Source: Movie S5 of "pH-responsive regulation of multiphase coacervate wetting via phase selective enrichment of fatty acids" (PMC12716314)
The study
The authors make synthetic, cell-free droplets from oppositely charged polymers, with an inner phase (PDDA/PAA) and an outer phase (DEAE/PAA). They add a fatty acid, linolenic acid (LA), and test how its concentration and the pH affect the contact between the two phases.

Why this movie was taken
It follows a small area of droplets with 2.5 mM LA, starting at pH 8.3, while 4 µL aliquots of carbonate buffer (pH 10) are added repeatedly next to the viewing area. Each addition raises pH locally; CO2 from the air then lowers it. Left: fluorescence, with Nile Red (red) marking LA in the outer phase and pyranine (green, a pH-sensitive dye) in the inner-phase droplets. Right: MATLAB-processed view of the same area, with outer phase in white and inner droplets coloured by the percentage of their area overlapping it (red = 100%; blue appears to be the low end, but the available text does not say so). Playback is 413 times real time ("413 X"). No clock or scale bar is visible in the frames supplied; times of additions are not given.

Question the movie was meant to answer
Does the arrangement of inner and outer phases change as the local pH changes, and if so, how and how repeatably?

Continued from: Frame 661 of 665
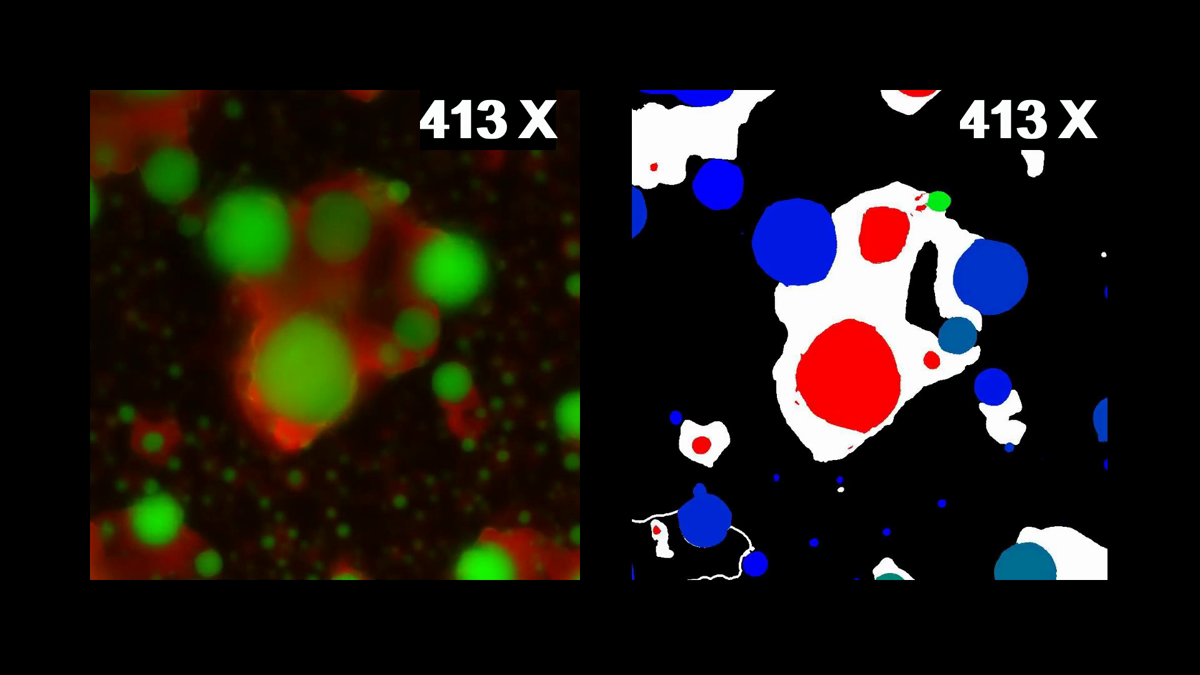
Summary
Two immiscible polymer liquids meet at an interface whose cost, relative to each liquid's contact with water, sets whether the outer phase engulfs or releases inner droplets. Rising pH probably deprotonates linolenic acid and favours release; CO2 acidification favours return. Times are frame numbers, because the real interval per frame is not given.

At frame 1 the outer phase envelops most inner droplets in branching chains. By frame 19 it has begun expelling them, and by frame 67 many have merged or left while the outer phase rounds up. It partly re-engulfs them by 79, releases them by 91, draws them back from about 169 to 191 and releases them again by 211. A third return runs from about 233 to 259 and a fourth release from 263. A fourth, slower return is deep by 371, and a fifth release follows by 375. This last state persists through frame 661. Throughout, inner droplets coarsen by fusion, so later cycles involve fewer, larger droplets.

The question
Partly. The movie clearly shows that the arrangement changes: release means withdrawal of the outer phase and low overlap (frames 91, 211, 375), and return means spreading of the outer phase around the droplets (79, 191, 371). The direction is repeatable, with five releases and four returns, and the authors' wider-field movie of this experiment shows the same switches. The extent is not: returns are usually incomplete, some droplets never leave, average overlap at each release stays higher from the second onward, and the fifth release does not reverse.

The movie does not itself report the link to pH. Additions are unmarked. Pyranine's large jumps (79, 191, 375, 465) are uniform across free droplets and solution, as exposure or gain changes would be. Its pKa in other media, about 7.0–7.9 [PMC9032885], leaves little response above pH 8.3. The pH explanation rests on the experimental design. Overlap values are approximate, and sudden jumps, as at 191, are partly segmentation errors.

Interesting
1. The outer phase develops dye-poor pockets, mottled by frame 127 after the second release, round by 181–191 and fewer and larger later. They are probably vacuoles of dilute solution formed as pH swings alter polymer charge and water content; in a companion movie the authors report vacuolisation of the outer phase as a basic front spreads. I am fairly sure they are real compartments, unsure of their contents. Confocal imaging with a fluorescent dextran in the surrounding solution, during one controlled pH step, would test this.

2. The final release outlasts every earlier one (375–661), after a fourth return about three times slower than the third. Carbonate may accumulate and slow acidification, or the outer phase may lose responsiveness; the authors report fatigue after three cycles with oleic acid. The long hold is clear; its cause is not. Calibrated pH imaging with a dye suited to pH 8–10, followed by a small acid addition, would separate these explanations.

3. Cycling leaves a memory: inner droplets fuse around releases (211, 375), and some stay at full overlap. Repeated crowding could drive irreversible coarsening that changes later responses. Fusion is fairly certain, cycling's role is a guess, and projection may explain the retained droplets. Three-dimensional tracking of cycled and constant-pH samples would test it.

